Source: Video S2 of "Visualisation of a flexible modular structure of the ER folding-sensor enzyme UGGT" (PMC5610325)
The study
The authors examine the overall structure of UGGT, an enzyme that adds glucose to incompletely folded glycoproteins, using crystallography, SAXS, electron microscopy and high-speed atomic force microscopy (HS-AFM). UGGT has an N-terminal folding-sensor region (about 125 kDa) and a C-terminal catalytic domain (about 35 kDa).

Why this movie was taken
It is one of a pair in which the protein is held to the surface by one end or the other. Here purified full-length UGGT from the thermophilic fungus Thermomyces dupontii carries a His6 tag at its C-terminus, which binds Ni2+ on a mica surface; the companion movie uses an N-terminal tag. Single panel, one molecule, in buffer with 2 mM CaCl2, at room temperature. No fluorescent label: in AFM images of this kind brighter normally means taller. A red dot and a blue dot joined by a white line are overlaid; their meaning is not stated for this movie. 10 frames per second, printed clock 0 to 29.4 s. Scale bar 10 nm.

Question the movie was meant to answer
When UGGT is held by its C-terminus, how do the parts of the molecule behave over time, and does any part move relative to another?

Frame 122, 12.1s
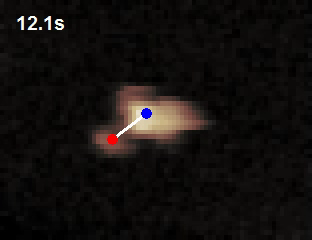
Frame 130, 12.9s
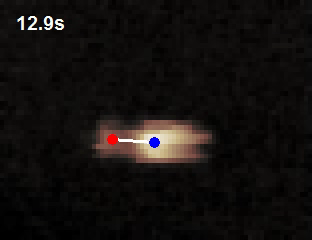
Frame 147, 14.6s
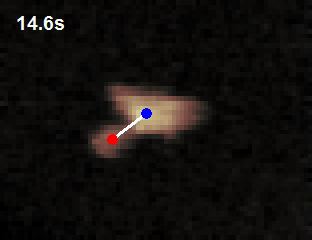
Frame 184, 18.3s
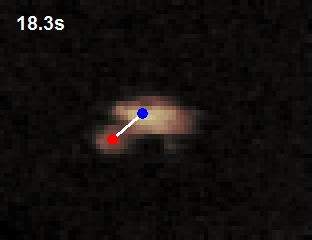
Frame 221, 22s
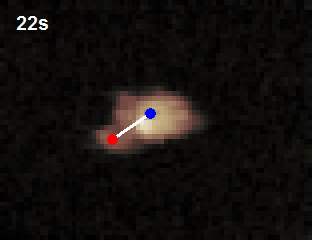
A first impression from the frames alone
The domains repeatedly seem to part almost completely and rejoin, as if on a very thin extendable tether. The mark goes from about 6 nm to about 16 nm from the lobe in 0.2 s at 13.8-14.0 s. Very low bridges or apparent bare mica also recur near 15.2, 17.7, 20.2, 21.0 and 22.9 s, each followed by rejoining. The gap is visible in the outlines themselves, so it does not depend on the mark. A packed two-domain unit should not do this, whereas an unfolded or extended linker too thin to image could. Mechanical loosening by tip or surface has been proposed for AFM data on UGGT, so the cause is open.

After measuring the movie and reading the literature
Two enzyme parts briefly separate, then rejoin
In this single-molecule movie the small and large lobes of UGGT come fully apart in 1 of 295 frames and nearly apart in 8 others, then close again; the one full gap is about as long as the floppy linker the authors already proposed, but no force test exists to show whether the AFM tip opens it.

UGGT has a large folding-sensor part and a small catalytic part. Whether these form one rigid unit or are loosely tied is disputed. What this movie cannot settle should be said first: there is one C-tagged molecule, no force series and no linker mutant, so why the parts separate is untested.

The main event is real, in 1 of 295 frames. At 14.0 s (frame 141) the marked distance reaches 16.5 nm, from 6.0 nm 0.2 s earlier, and the large lobe's own centroid moves from 8.1 to 17.6 nm. With the drawn line masked, the level joining the lobes falls to about 2 SD above mica, against about 16 SD typically. The gap appears inside all six scan lines measured, 7.5-9.2 nm on five, though only four of the six come within 30 grey of mica. Slow scanning did not make it. One frame later the lobes are joined. Eight other frames (153, 178, 203, 204, 211, 217, 219, 230) have thin bridges still 5-7 SD above mica, as two blurred neighbours could give. So repeated near-parting holds; repeated bare mica does not.

The N-tagged movie does not repeat it in 479 frames, but its low-bridge frames are often ones where the small lobe is poorly imaged, a weak negative.

A disordered tether fits the size. The domain map leaves 47 residues between the beta-rich and catalytic regions, about 17 nm fully stretched. A published law for disordered chains on mica gives about 8.5 nm at rest. By inference, the gap needs no unfolding. Against this, a freely relaxed linker should show such gaps often, not once, so the lobes are docked or close nearly all the time and something rare opens them. The largest extension lies near the fast-scan direction, and low-bridge frames show more tearing and less apparent volume. These are compatible with tip pushing, and also with free motion during a scan.

The idea is not new. The source paper already concludes that an unstructured linker joins lobes of variable spacing, and plots distances. Modenutti et al. already argue that AFM pulls these domains apart unnaturally. What I did not find in print is this brief gap and its match to linker length: one event in one molecule, a small detail in a known dispute. The next test is low-force imaging of several C-tagged molecules, with a shortened linker, asking whether gap length follows linker length and gap frequency follows force.

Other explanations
Tip- or surface-driven opening (about 50% that it contributes; compatible with the tether). For: in frame 141 the extension points 9 degrees from the fast-scan axis; low-bridge frames show more row-to-row tearing (13.4 against 8.4 cells) and about 12% less apparent volume; Modenutti et al. propose mechanical breakage; a relaxed linker should part more often than 1 in 295. Against: mild settings (1.5 nm amplitude, 90% set-point), and the opening did not last. Tearing also follows from free motion during a scan.
Resolution only, for the eight lesser frames (about 60%): two broadened neighbouring lobes leave a low, non-zero valley; some of these gaps run across scan lines, where timing can thin the bridge. It does not explain frame 141.
Unfolding of the weakly ordered C-terminal beta-rich part (residues 1038-1142) adding slack (about 10%): possible, not required by gap length.
Two molecules or a cut linker (about 5%): against, the lobes stay together for 29 s.
Overlay or encoding error (<3%): masked measurement and centroid agree.

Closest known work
PMC5610325 (source, opened), nearest: same molecule and same conclusion, a catalytic lobe tethered by an unstructured linker. Left as new: only one transient gap and its size beside linker length.
PMC8024514 (Modenutti 2021, opened): argues CAT and beta-S1/S2 are a rigid unit (1,400 A2 buried) and that the source's domains "can indeed be pulled apart by AFM", likely by mechanical denaturation. Parting in these data is thus already discussed, with a rival cause.
PMC9776203 (HS-AFM of disordered proteins, opened): the length law, globules joined by disordered chains, no tip disturbance reported for them. Not UGGT.
PMC5681550 (Cas9 HS-AFM, opened): flexible apo-Cas9, general precedent.
PMC7687155 (opened): no AFM gap in the passages found.
PMC13411425 (opened): word search found nothing on UGGT.

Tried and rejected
Overlay-only explanation: masked and remeasured; the lobe centroid moves too. Line bleed: parallel profiles to +/-10 px. Duplicated frames: none, minimum frame difference 4.7. Slow raster shear for frame 141: gap is within scan lines. Counting rows with any dip: rejected, it flags about 90 of 295 frames, mostly outline notches. Requiring two lines at bare level flags 13 frames, including 10, 38 and 54 before the cited window, but only 141 has more than two such lines. Grid script first returned no output, redone. Tip-force dependence: not testable.

